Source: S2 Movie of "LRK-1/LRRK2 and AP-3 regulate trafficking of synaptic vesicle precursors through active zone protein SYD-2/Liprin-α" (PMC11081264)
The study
The authors film fluorescently tagged synaptic vesicle proteins and endolysosomal proteins in touch receptor neurons of living, anaesthetised L4 worms, and ask how these proteins are carried out of the cell body and which genes control this.

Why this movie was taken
It is part of the basic description of carriers in wildtype animals. It shows the PLM neuron, with the cell body on the right and the first part of its main process running to the left; leftward motion is therefore anterograde (away from the cell body) and rightward is retrograde. Green is SNG-1::GFP (synaptogyrin, a transmembrane synaptic vesicle protein); red is mScarlet::RAB-7 (endolysosomal marker); overlap looks yellow or orange. The two colours were taken one after the other, at 1.3 frames per second, so a moving particle may look slightly offset between colours. The movie lasts about 3 min; playback is 20 frames per second. A scale bar is drawn, but its length is not stated for the movie.

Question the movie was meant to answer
Do the two markers move together or separately in the process, in which direction, and how far from the cell body is each found?

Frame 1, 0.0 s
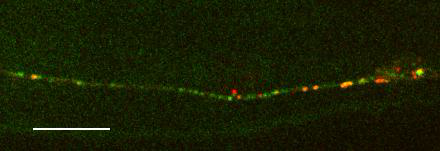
The PLM touch receptor neuron makes its synaptic vesicle proteins in the cell body and must ship them down a long, thin process to distant synapses. From other work, its microtubules point mostly plus-end-out, so the kinesin-3 UNC-104/KIF1A carries vesicle precursors outward while dynein brings cargo back. SNG-1 spans the membrane and so marks the carriers that hold it; RAB-7 sits on late endosomes and lysosomes. The experiment asks whether some SNG-1 leaves the cell body in carriers that also bear RAB-7, rather than only in separate vesicle precursors.

At the start, SNG-1 already lines the whole visible process as many small, faint puncta, most without detectable RAB-7. RAB-7 is concentrated in the cell body and nearby process, where several brighter compartments, some elongated, carry both markers; these are probably endosome-like carriers. The balance between the markers varies from one compartment to the next, which suggests a mixed population. One double-labelled punctum lies far out along the process, so shared carriers are not strictly confined to the cell body region. A RAB-7-only spot sits just off the process at its bend and may not belong to the neuron. Overlap in one frame could also be two organelles too close to resolve; only joint movement will support a shared carrier, and direction is still unknown.

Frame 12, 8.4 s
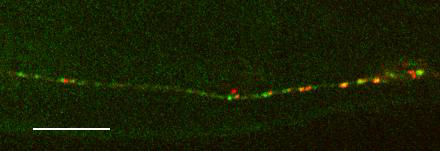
The distal carrier bearing both markers is clearly mobile and probably engages opposing motors. It first moves anterograde, slowing toward the distal edge of the view, then appears to reverse at about 4.6 s and runs back faster, ending closer to the cell body than it began. A swap with an incoming carrier at the edge is possible but less simple. Kinesin could drive the outward phase and dynein the return, though neither motor is visible.

SNG-1 and RAB-7 overlap or stay close through both phases, supporting one shared carrier. RAB-7 leads during the fast return and SNG-1 trails, a gap that sequential colour capture could produce, so it need not mean the markers separated.

Near the cell body, double-labelled compartments mostly hold position, although two neighbours draw closer, chiefly because the proximal one shifts anterograde. Several SNG-1-only puncta also barely move, so much of the cargo is paused. The RAB-7 spot beside the bend stays fixed.

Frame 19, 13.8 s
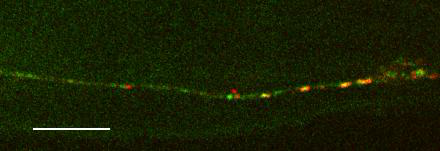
The distal carrier resumes retrograde travel after a pause, as expected if dynein engagement is intermittent. It barely moves until about 10 s, then runs fairly steadily toward the cell body, covering about four-fifths of the scale bar's length. While it pauses, SNG-1 and RAB-7 largely overlap; once it runs, RAB-7 again leads with weaker SNG-1 close behind. A gap that appears with speed supports a capture delay and one shared carrier, although SNG-1 is faint in some frames.

Nearer the cell body, two pairs of double-labelled compartments meet in the same way, one pair between the bend and the soma and one beside the soma. In each, the soma-side member creeps anterograde until it abuts its outer neighbour, forming an elongated signal. This could be docking, fusion or simply crowding; subsequent separation would argue against fusion. The compartment between the two pairs stays put.

In the cell body, a RAB-7-rich spot nears the SNG-1-rich spot by 11.5 s, RAB-7 lies beside and beyond it at 13.0 s, and by 13.8 s a mostly RAB-7 spot sits on the side away from the main process. It probably crossed the soma, but a focus change could also reveal it.

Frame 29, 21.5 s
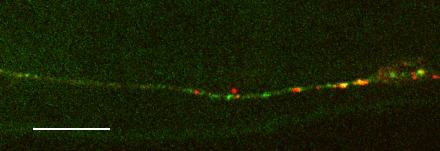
The distal carrier keeps returning toward the cell body in bursts, as expected if dynein's pull is intermittent or opposed. It runs retrograde until about 16 s, stalls and drifts slightly anterograde until about 20 s, then runs again, netting almost one scale-bar length. SNG-1 and RAB-7 overlap closely during the stall, while RAB-7 leads in the runs on either side, strengthening the case for one shared carrier with a capture delay.

Nearer the cell body, the joined pair between the bend and the soma resolves into two by 15.3 s. The smaller, RAB-7-rich part runs retrograde past a faint double-labelled punctum that stays behind, and reaches the next compartment toward the soma by 18.4 s. This favours transient contact over stable fusion, although fission of one organelle would look similar.

Just proximal to the bend, a punctum that carried both markers gives off a small double-labelled part at about 16 s, which runs retrograde and reaches the next compartment by about 19 s. A second follows the same path by 21.5 s. The punctum keeps SNG-1 but loses most of its RAB-7, while the receiving compartment ends elongated and RAB-7-rich. RAB-7 membrane therefore travelled between them, though arrival need not mean fusion. The two most proximal compartments barely move.

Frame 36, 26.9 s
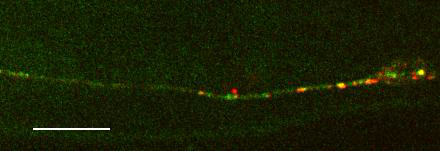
RAB-7 membrane now moves outward over short distances, in the opposite direction to the transfer in the last interval. A faint RAB-7-bearing punctum appears on the distal side of the RAB-7-rich compartment by about 23 s and moves anterograde, reaching the SNG-1 punctum just proximal to the bend by 26.9 s. Meanwhile, a second small RAB-7 spot approaches the compartment from the cell body side and is no longer separate by 24.6 s. Small RAB-7 carriers may therefore shuttle between larger compartments, although passing without fusion would look similar.

The distal carrier stalls near the bend, making almost no net progress after 22.2 s. SNG-1 and RAB-7 largely overlap while it waits, again fitting one shared carrier.

Beside the cell body, the proximal compartment, which had crept anterograde until now, starts shifting retrograde after about 24.6 s. Its RAB-7-rich part advances toward the soma, leaving weaker double-labelled signal behind. Dynein may be stretching or splitting it, or two touching organelles may be separating. Compartments inside the soma show little net movement.

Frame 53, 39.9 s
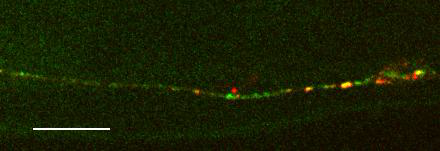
The proximal process now shows a compartment dividing unequally, with its parts leaving in opposite directions. The retrograde shift reported earlier reverses first: the RAB-7-rich compartment beside the soma moves anterograde until about 31.5 s and stretches by 33.8 s. By 35.3 s it has resolved into two. A part carrying both markers abuts the next compartment outward and looks continuous with it by 39.9 s, while a RAB-7-rich part runs retrograde to the soma entrance. Opposing motors may be pulling an endosome apart, perhaps sorting SNG-1 from RAB-7-rich membrane, but two overlapping organelles exchanging neighbours would look similar.

That next compartment itself makes a brief excursion: an SNG-1-rich punctum with some RAB-7 separates on its outward side by 29.1 s, pauses, and closes on it again by about 33 s. It may be a tethered fragment or a visiting carrier.

Closer to the bend, the other RAB-7-rich compartment holds until 37.6 s, then shifts retrograde as a small double-labelled punctum appears distal to it, possibly a fragment. The SNG-1 punctum reached earlier by RAB-7 soon lacks it, so that contact was brief.

The distal carrier stays paused, both markers together, with only a slight anterograde shift at the end.

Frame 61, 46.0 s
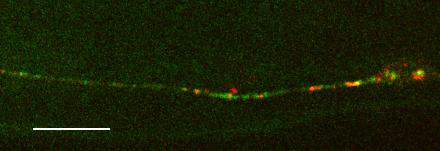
SNG-1 and RAB-7 now travel outward together through the proximal process. The small punctum seen distal to the RAB-7-rich compartment runs anterograde in every frame to about 43 s, then slows and stops short of the bend by about 45.3 s, after roughly a third of the scale-bar length. Both markers are present along most of its path, though their balance varies, so it is probably one shared carrier, perhaps moved by a kinesin.

The compartment it may have left shifts slightly retrograde. A small RAB-7 spot lies on its distal side at 43.0–43.7 s, but they form one elongated signal by the end, as expected if budding was incomplete or contact transient. The brighter double-labelled compartment nearer the soma changes length and shifts modestly retrograde, with no lasting division.

The RAB-7-rich part that reached the soma entrance moves deeper until about 43 s. By 45.3 s, RAB-7 signal overlaps the SNG-1-rich area there; organelles at different depths could also overlap this way. The distal carrier stays paused.

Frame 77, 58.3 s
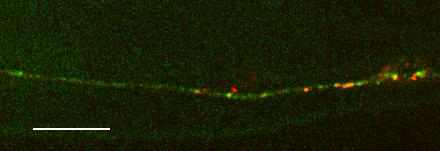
A double-labelled compartment near the soma now appears to release a small carrier. It shifts anterograde by 48.3 s, its outward end extends by 52.2 s, and by 54.5 s a punctum bearing SNG-1 and RAB-7 sits distal to it. The punctum then stays close by, so this probably reflects kinesin pulling out a fragment that fails to run; separation of two touching organelles would look similar. SNG-1 is relatively enriched on the soma side, suggesting uneven membrane composition or an adjacent vesicle cluster.

The RAB-7-rich compartment nearer the bend creeps anterograde and shrinks to a compact, double-labelled punctum. At about 57 s a faint RAB-7 carrier with some SNG-1 leaves its outward side and runs anterograde, about a quarter of the scale-bar length by 58.3 s. Some membrane was therefore probably lost as a moving carrier, although a faint carrier passing through would look similar.

The shared carrier that stopped short of the bend stays put, and its RAB-7 weakens by 54.5 s while SNG-1 remains. This could mean RAB-7 loss, membrane separation or defocus. The distal carrier moves slightly retrograde and returns by 52.2 s, still essentially paused. In the soma, SNG-1 and RAB-7 overlap in a brighter spot near the process entrance.

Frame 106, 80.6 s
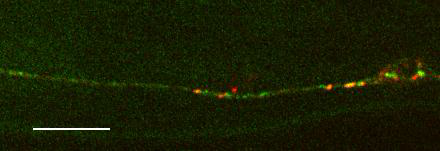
The cell body now seems to export RAB-7 membrane into the process twice. A RAB-7-rich spot appears just outside the soma at 66.0 s, moves anterograde and reaches the SNG-1-rich end of the nearest compartment by about 69 s. A second lies at the soma edge by 70.6 s and follows more slowly, reaching the same place by about 79 s, where both markers overlap at 80.6 s. These endosome-like carriers could have joined the compartment, or simply stopped beside it.

RAB-7 also moves outward at the bend. The faint carrier that left the RAB-7-rich compartment reaches the shared carrier whose RAB-7 had faded by about 62 s, and RAB-7 is clear there again by 66.0 s, so arrival may explain the recovery. By 75 s two double-labelled puncta are separate on its outward side, and both run anterograde past the bend. The leading one reaches the still-paused distal carrier by 80.6 s; the trailing one is just behind. SNG-1 remaining at the old site suggests partial separation, or an adjacent vesicle cluster.

Meanwhile, the compact double-labelled punctum reverses, running retrograde to its soma-side neighbour by 66.0 s. Two parts are distinct at 69.1–72.9 s, but only one remains by 76.7 s: repeated contact is likely, though fusion or a missed departure is possible.

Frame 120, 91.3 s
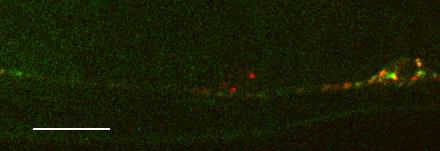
A shared carrier passes the long-paused distal carrier and then comes back, so kinesin- and dynein-like movement alternate on one organelle while its neighbour stays held. The leading punctum, which reached the paused carrier at 80.6 s, emerges on its anterograde side by 82.1 s and gets about a third of the scale-bar length away by 84.4 s. It then turns round, runs retrograde past the paused carrier and lies on its soma side by 89.0 s. RAB-7 leads with weaker SNG-1. Its even speed into and out of contact favours passing over a fragment pulled from the paused carrier, though membrane exchange cannot be excluded.

The trailing carrier also reverses: after about 81 s it runs back through the bend and, from 84.4 s, pauses proximal to it with both markers. A faint RAB-7 spot runs retrograde nearer the soma and reaches the compact punctum by about 88 s; another leaves that punctum outward at once. By 89.8 s a RAB-7-rich spot sits between the compact punctum and the elongated compartment, which had stretched toward it at 89.0 s, so it is probably a fragment of that compartment.

The dimming at 91.3 s is a focal shift, not marker loss; a second RAB-7 spot sharpens beside the bend, supporting an origin for these spots outside the neuron.

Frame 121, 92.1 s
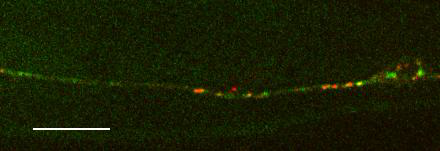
The neuron's carriers show no clear transport in this single frame step (under a second); focus has returned to the process. The long-paused distal carrier is bright in RAB-7 again with some SNG-1, almost where it was, now as one elongated signal that probably includes the carrier that had returned to its soma side. The compartments nearer the soma reappear at nearly the same places. This confirms that the last dimming was not loss of either marker.

The refocus also separates organelles by depth. In the soma, an SNG-1-rich cluster stays bright while the RAB-7-rich spots flanking it fade, so they probably lie at a different depth, although rapid movement cannot be excluded. Some of the earlier overlap in the soma could therefore be stacking rather than shared membrane. In the process, RAB-7-rich and more SNG-1-rich compartments sit in series, several carrying both markers.

Far out, at the distal edge, weak RAB-7 accompanies SNG-1 in both frames, possibly another shared carrier. The upper RAB-7 spot off the bend disappears as the process sharpens, further supporting an origin outside the neuron.

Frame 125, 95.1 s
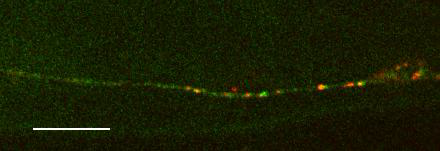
RAB-7 and SNG-1 membrane shifts outward together at three places in the process, as expected if kinesin briefly prevails. Near the soma, two double-labelled compartments converge: both creep anterograde, the proximal one faster, so their gap closes by 93.6–94.4 s. They end as one compact signal, RAB-7-rich at its outward end with SNG-1 on the soma side. That persisting asymmetry suggests docking or incomplete mixing, though a capture delay could contribute.

At the long-paused distal carrier, the elongated signal compacts by 92.9 s, stretches anterograde at 94.4 s and by 95.1 s has become two puncta, both carrying RAB-7 and SNG-1, while the proximal one barely moves. The carrier that came back in the previous interval was last seen on the soma side, so it has probably passed its held neighbour again. While the two overlapped their identities cannot be followed, and a fragment pulled from the paused carrier remains possible.

Between these sites, a faint punctum bearing both markers moves anterograde toward the SNG-1-rich compartment, slowing at the end. In the soma, the SNG-1 cluster fades and partly returns while nearby RAB-7 brightens, probably because of focus.

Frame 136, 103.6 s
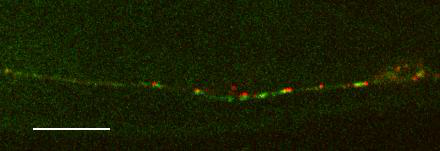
Shared carriers now make sustained outward runs, as expected if kinesin outpulls dynein. The punctum that parted from the long-paused distal carrier, probably the earlier visitor, moves anterograde in every frame, faster after 99.7 s, and covers about two-fifths of the scale-bar length while its neighbour stays put. It is RAB-7-rich with weaker SNG-1. Unlike the earlier excursion, it has not turned back.

Nearer the soma, the compact signal divides by 96.7 s. Its brighter double-labelled part runs a similar distance anterograde, slowing after 99.7 s, while a small RAB-7-rich spot stays behind. That favours docking over complete fusion in the last interval, though fusion followed by fission remains possible. The faint punctum reaches the SNG-1-rich compartment by 99.7 s, and faint RAB-7 appears on the outward side by 101.3 s, so it probably passed through while the SNG-1 stayed.

Closest to the soma, dynein may briefly prevail: the outer compartment shifts retrograde and joins its neighbour by 102.0 s. At 103.6 s the SNG-1 signal is displaced across the whole field relative to RAB-7, so the offsets reflect sample movement between colour captures, not sorting.

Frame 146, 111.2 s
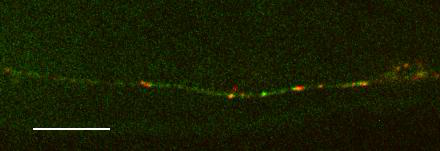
The long-paused distal carrier finally leaves its pause and follows the outward-running carrier, as expected if kinesin now prevails on both. It moves anterograde until about 107.4 s, almost stops, then runs again to reach the slower carrier ahead, with a net run of about three-fifths of the scale-bar length. By 111.2 s they form one elongated double-labelled signal. They may have joined, but docking or simple proximity would look the same.

At the bend, a double-labelled punctum moves anterograde until about 107.4 s, then stops beside an SNG-1 punctum. The brighter compartment that had run outward nearer the soma reverses after 107.4 s, probably through dynein. RAB-7 lies ahead and SNG-1 behind at the end, as a capture delay would produce. So carriers along one process change direction independently.

The SNG-1-rich compartment between them and the small RAB-7 spot left behind stay put. At the distal edge another shared carrier also holds its place. Marker overlap largely returns by 105.1 s, supporting sample movement as the cause of the offsets at 103.6 s.

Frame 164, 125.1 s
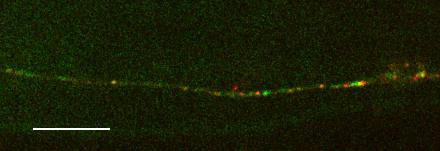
The two distal carriers part in opposite directions within one stretch of process, which suggests that motor balance is set on each carrier. From 112.0 s one runs retrograde, RAB-7 leading and SNG-1 trailing, covers nearly three-fifths of the scale-bar length by 114.3 s and then pauses short of the bend. The other moves anterograde, slowing, and pauses from about 119 s after roughly two-fifths of that length, with both markers. Their brief overlap was therefore contact, not lasting fusion; the rear one probably turned back, although they could have exchanged places.

At the distal edge, a shared carrier slips out of view at about 119 s, and one with both markers enters from about 122 s moving retrograde, perhaps the same one.

The bright carrier nearer the soma continues its retrograde run, probably dynein-driven, and reaches the small RAB-7 spot by 115.9 s. By 118.2 s RAB-7-rich membrane lies beyond the spot, and by 120.5 s it is no longer separate from the compartment nearest the soma. The spot stays behind, favouring passing or brief docking over full fusion. At 125.1 s that compartment still shows RAB-7-rich and SNG-1-rich stretches in series, so any mixing is incomplete.

After 116.6 s the punctum at the bend runs retrograde, RAB-7 leading, and abuts the SNG-1-rich compartment by about 120 s, leaving some SNG-1 at the bend.

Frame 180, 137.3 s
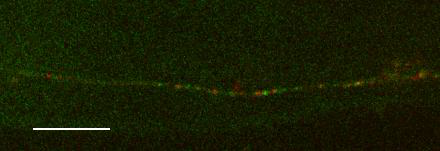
Two shared carriers pass each other in the distal process, one moving outward and one inward, so kinesin and dynein probably drive opposite transport along the same stretch. The compact distal carrier ends its pause and moves anterograde in every frame, at uneven speed, covering over four-fifths of the scale-bar length. The carrier that entered at the distal edge moves retrograde over about two-thirds of that length, its SNG-1 and RAB-7 together. They merge into one signal at 136.6 s and are apart again at 137.3 s, when the weaker RAB-7 spot behind the outward carrier is the inward one. Passing explains this better than a split, although exchange at contact cannot be excluded; defocus dims both at that moment.

Near the soma, the RAB-7-rich outward end of the nearest compartment detaches by 127.4 s, supporting docking over full fusion. It reaches the small RAB-7 spot at 128.9 s. A RAB-7-rich carrier with some SNG-1 then continues outward, abutting the soma side of the SNG-1-rich compartment by 137.3 s. The small spot seems displaced at 131.2 s and a double-labelled punctum occupies its place by 133.5 s, so the two may have exchanged places.

The SNG-1-rich compartment stays put. Just distal to it, a double-labelled punctum probably moves outward past the bend after 131.2 s, though crowding makes its identity uncertain.

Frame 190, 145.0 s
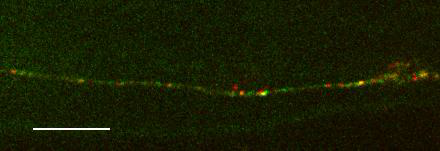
A carrier near the bend now switches travel direction, probably as dynein takes over from kinesin. The double-labelled punctum that had moved past the bend continues anterograde until about 139.6 s, then runs retrograde past the bend again by about 143 s. RAB-7 leads and SNG-1 trails in both directions, as a capture delay predicts, favouring one shared carrier. At 143.5–144.3 s the RAB-7-rich punctum that had sat on the outward side of the SNG-1-rich compartment shifts anterograde to meet it, and by 145.0 s one compact double-labelled punctum lies just proximal to the bend. A fainter one already sat there, so several organelles have met, whether or not they fuse.

Farther out, transport stays bidirectional. The most distal carrier moves outward over nearly half the scale-bar length, slowing at the end, with SNG-1 clear again; its earlier loss was mostly defocus. The inward carrier it passed continues retrograde and pauses by 141.2 s with both markers. Behind it, a second outward carrier covers about three-quarters of the scale-bar length.

The RAB-7-rich carrier that had abutted the soma side of the SNG-1-rich compartment moves into overlap with it after 143.5 s, not necessarily fusing. Nearer the soma, the small RAB-7 spot that had stayed put begins to move retrograde at 145.0 s.

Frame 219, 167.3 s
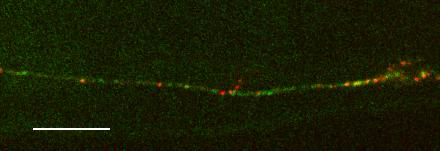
A RAB-7-rich carrier emerges from the SNG-1-rich compartment near the bend on the side opposite to its arrival, so their overlap looks like passage or docking rather than stable fusion. It is separate on the anterograde side by 148.8 s and creeps outward. It appears to pass the double-labelled punctum between 156.5 and 159.6 s, then runs beyond the bend by 163.4 s. A RAB-7-rich punctum lies closer to the bend at the end, so the carrier probably turned back. SNG-1 mostly stays behind, although the punctum carries some at 156.5 s.

Beside the soma, RAB-7-rich membrane shows on the proximal side of the SNG-1-rich compartment in the process. A bright patch by 159.6 s becomes two spots by 163.4 s, leaving the markers alternating in series. RAB-7 in both soma and process brightens within one frame at 156.5 s, so refocusing explains part of this gain; export and retrograde arrivals remain possible.

The most distal carrier is gone by 148.8 s, probably having left the view. The inward carrier it had passed stays nearly in place with both markers. The second outward carrier's RAB-7 reaches it by about 150 s, beyond a paused SNG-1 punctum without clear RAB-7. At about 153 s a RAB-7-led punctum leaves its anterograde side, gets nearly half the scale-bar length away and returns by about 159 s. Another SNG-1 punctum without clear RAB-7 persists farther out.

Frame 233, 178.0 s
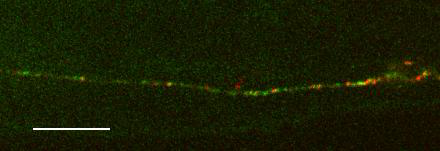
Two carriers now pass through the bend in opposite directions, as expected if motor balance is set on each carrier. The RAB-7-rich punctum that had probably turned back keeps running retrograde, which supports that reading. It passes the double-labelled punctum by 168.8 s, reaches the SNG-1-rich compartment by 171.1 s and emerges on its soma side by 172.6 s, slowing after 174.2 s. SNG-1 largely stays in place, so this looks like passage or brief contact rather than stable fusion. By 178.0 s a double-labelled punctum lies slightly back toward the bend, possibly the same carrier drifting anterograde.

The double-labelled punctum leaves anterograde, probably kinesin-driven, covering about three-quarters of the scale-bar length and slowing at the end. Its marker balance varies, but both signals stay close, favouring one shared carrier.

The distal carrier creeps anterograde and returns, effectively paused; the outer SNG-1 punctum also stays put, without clear RAB-7. Shared and separate carriers therefore coexist well beyond the bend.

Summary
The PLM neuron carries SNG-1 in a mixed set of carriers. Many small SNG-1 puncta lack detectable RAB-7 and line the process, often paused; larger compartments bearing both markers are commonest near the cell body. Shared carriers move in bursts, probably under kinesin and dynein, and change direction independently. One distal carrier moved outward, reversed at about 4.6 s, travelled back until about 22 s and then paused beyond the bend for over a minute. While it was held, another shared carrier ran out past it (80.6–82.1 s), turned, came back past it by 89 s, and probably passed it again at about 94–95 s. The held carrier followed from about 104 s; the two met at 111 s and parted in opposite directions from 112 s. The outward one passed an inward shared carrier at about 136.6 s and had probably left the view by 148.8 s. Near the soma, compartments repeatedly met and parted, notably at 13.8–15.3, 35.3, 54.5 and 96.7 s, often keeping unequal marker content. RAB-7 membrane appeared to leave the soma twice at 66–80 s. Carriers passed through the bend in opposite directions at 167–178 s.

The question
The movie answers partly. SNG-1 and RAB-7 do move together: the distal carrier returning at 4.6–21.5 s, one running outward at 125–145 s and one running inward from the distal edge at 122–141 s show this best, and overlap during pauses supports shared carriage. RAB-7 leads in fast runs in both directions, as sequential capture would produce. Shared carriers move both ways, and no net bias was measured. The markers also occur apart: SNG-1 puncta without clear RAB-7 throughout, and RAB-7-rich carriers with little SNG-1 at 148.8–172.6 s. SNG-1 extends along the whole visible process. RAB-7 is concentrated in the soma and proximal process, yet shared carriers reach the distal edge (0–8.4 s, about 103–125 s, 139–145 s). Their farthest reach lies outside the view; sequential capture, defocus and a single neuron limit certainty. In rat and mouse neurons, by contrast, synaptic vesicle precursors and lysosomes were reported to travel separately [PMC7478246].

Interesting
1. Compartments touch and part while retaining SNG-1-rich and RAB-7-rich ends (93.6–96.7, 115.9–127.4 s). Small RAB-7 carriers also run from one compartment to the next (16–21.5, 57–62 s). This could mean docking, brief fusion or incomplete sorting. Contact is fairly certain; membrane exchange is not. Photoconverting SNG-1 in one compartment, with simultaneous two-colour imaging, would test transfer.

2. Carriers pass one another, and some reverse, in a thin process: past the held carrier at 80.6–89 s, and head-on at about 136.6 s. Direction therefore seems to be set on each carrier and not by the local track alone. Vesicles carrying only purified dynein and kinesin-3 also run, pause and reverse [PMC10662051], so no extra switch is required. Passing is fairly certain in the first case; identity after overlap at 92–95 and 111 s is not. Faster simultaneous imaging, in wildtype and reduced UNC-104 or dynein function, would help.

3. An SNG-1-rich compartment just proximal to the bend largely stays put as RAB-7-rich carriers pass it (about 101, 143–149 and 171–173 s). It may be a vesicle capture site, with low confidence. Photobleaching, vesicle markers and microtubule-end imaging could test turnover, identity and local track structure.

